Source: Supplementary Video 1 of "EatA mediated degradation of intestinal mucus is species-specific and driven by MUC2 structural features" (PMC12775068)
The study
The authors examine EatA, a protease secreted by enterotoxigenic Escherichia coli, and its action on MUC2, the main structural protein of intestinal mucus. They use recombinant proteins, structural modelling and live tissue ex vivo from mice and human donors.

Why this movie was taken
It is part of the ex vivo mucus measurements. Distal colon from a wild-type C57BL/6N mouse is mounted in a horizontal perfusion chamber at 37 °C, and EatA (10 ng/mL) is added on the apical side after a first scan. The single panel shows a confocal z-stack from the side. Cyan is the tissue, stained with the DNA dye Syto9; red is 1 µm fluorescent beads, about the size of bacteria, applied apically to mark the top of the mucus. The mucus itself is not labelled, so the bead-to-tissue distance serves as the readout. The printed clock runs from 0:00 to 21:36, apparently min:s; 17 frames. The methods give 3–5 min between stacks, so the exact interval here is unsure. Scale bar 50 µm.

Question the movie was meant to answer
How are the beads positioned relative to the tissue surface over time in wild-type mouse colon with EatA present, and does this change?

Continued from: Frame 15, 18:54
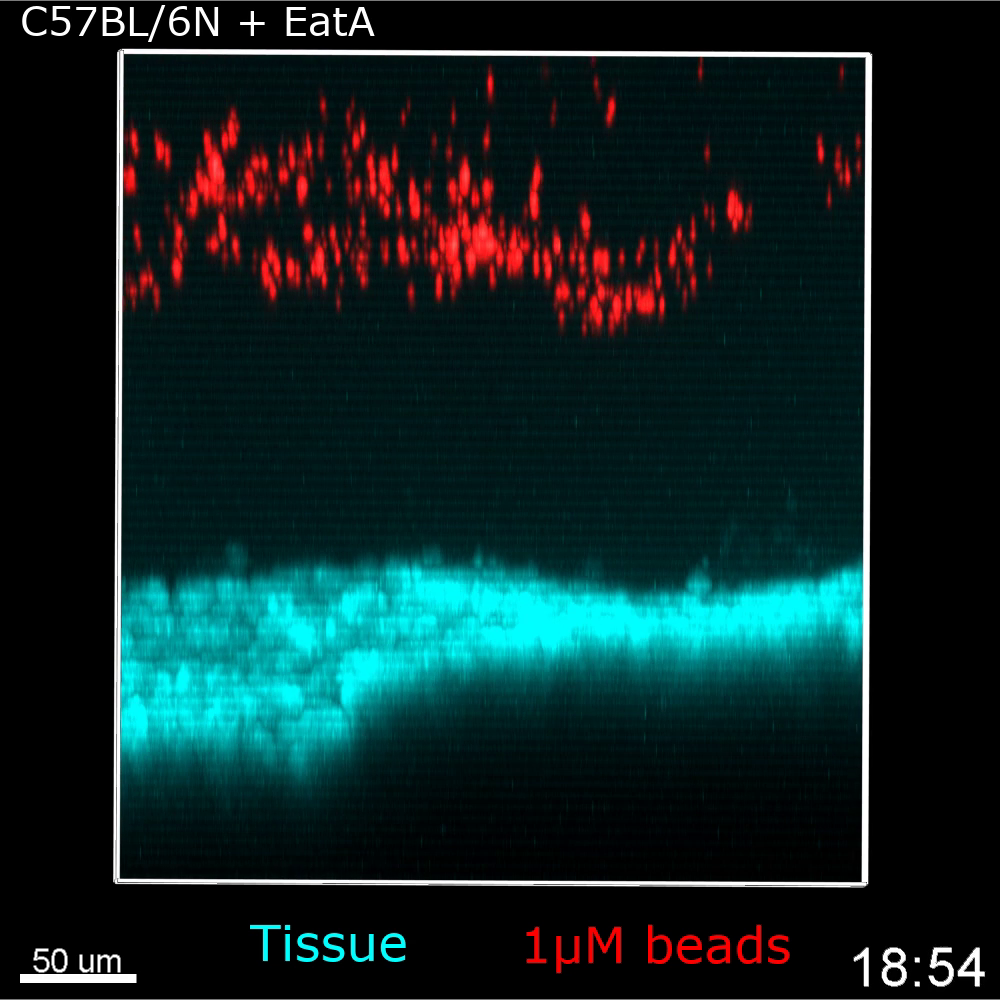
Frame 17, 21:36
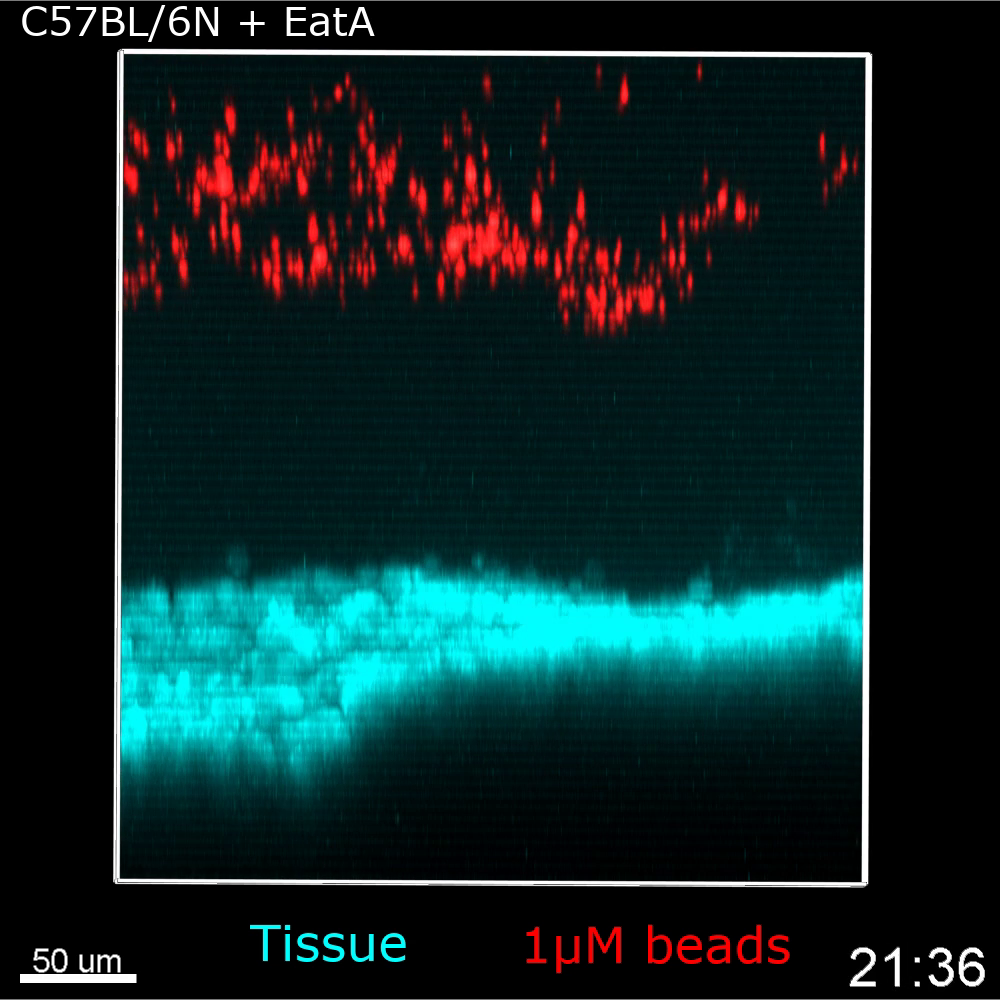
The mucus is still a working barrier at the end of the recording: no bead has reached the colonic epithelium. The tissue surface sinks about 2–3 µm while the lowest beads stay within about 1 µm, so the gap widens slightly, to about 113 µm at its shallowest. That step is too small to credit to fresh MUC2 secretion.

The lowest beads shift 1–2 µm sideways and the large upper clump about 3 µm at nearly constant height, so both supports still hold. High above, one isolated bead rises about 6 µm while another keeps its place, so slow currents, and not settling alone, act on upper beads that are not caught.

The small epithelial protrusion in the hollow stays attached, and the bump left by the brief bulge remains low. Overall, early narrowing gave way to a slow widening as the tissue sank back, with no progressive collapse attributable to EatA. Partial MUC2 cleavage, or mucus renewal offsetting it, remains possible; this tissue alone cannot show how thick the mucus would have become without the protease.

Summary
Goblet cells build the colonic barrier by secreting MUC2, which swells into a gel that here stays unlabelled. The gel carries bacteria-sized beads above the Syto9-stained epithelium, and EatA could weaken it by cutting MUC2.

At 0:00 the nearest beads sat about 110–115 µm above the tissue. By 5:23 most of the tissue had risen about 16 µm, and the hollow in its surface about 21 µm, while the lowest beads moved little, cutting the shallowest gap to about 100 µm. The flattening hollow shows that the explant itself changed shape, so drift alone is not enough; gel compression, with beads still settling above, fits. The cloud thinned from above and collected on an uneven support.

The shallowest gap was about 102–104 µm at 10:46, 107–108 µm at 16:10 and 113 µm at 21:36, as the tissue sank back about 5–6 µm and the lower beads held. No bead entered the deep gap. The epithelium stayed continuous as its Syto9 signal strengthened.

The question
The beads stayed roughly 100 µm or more above the tissue throughout. The gap narrowed by about 10–15 µm by 5:23, then slowly and partly recovered: its shallowest point returned to about the starting value, but along most of the bead boundary it was probably still 4–10 µm narrower at the end. There was no penetration.

The paper's other movies give context, one field each. In untreated wild-type colon the typical gap grew from about 113 to 160 µm within 6 minutes, as the tissue sank away from its beads, and ended near 155 µm. In MUC2+/Muc2-/- mouse colon with EatA the typical gap fell from about 60 to 16 µm, while its untreated control stayed near 80 µm. So the wild-type field here lacks the thickening of its control and shows nothing like the collapse seen in the MUC2+/Muc2-/- tissue. Because tissue movement dominates both wild-type movies, that difference cannot be assigned to EatA without replicates. MUC2 cleavage is not measured, and the uncertain interval makes rates unreliable: 17 frames at 3–5 min would last longer than the clock shows.

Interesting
1. *Narrowing, partial recovery and no net growth.* Healthy mouse colonic mucus is reported to grow about 2 µm/min (PMC11529412), some 40 µm over this recording, yet no net gain appears. EatA erosion could be balancing secretion, secretion could be low, or gel compressed by the rising tissue could be recoiling. I am confident of the time course but not its cause. Labelled mucus, inactive EatA, secretion inhibitors and replicates would separate these.

2. *Two bead shelves.* On one side, beads collect at two heights about 35–40 µm apart (clear at 16:10 and 21:36), and on the other the support climbs more steeply than the tissue. One bead roughly 100 µm above the lowest ones also keeps its place from 16:10 to 21:36. This could mean looser mucus over firmer gel, or an uneven surface stacked in projection. Single optical slices, lectin-labelled mucus and bead-tracking microrheology would test it.

3. *Syto9-positive bumps.* One bump in the hollow grows and brightens from about 14:49 and stays attached. A rounded body about 12 µm wide bulges up at 17:32 and has largely subsided by 18:54. They may be extruding cells or DNA held in mucus, though rising Syto9 signal could simply reveal existing cells. Brightening and a bright surface body also appear in the untreated wild-type movie, so neither need be caused by EatA. My confidence is low. A membrane label, an impermeant DNA dye and caspase staining, with and without EatA, would help.

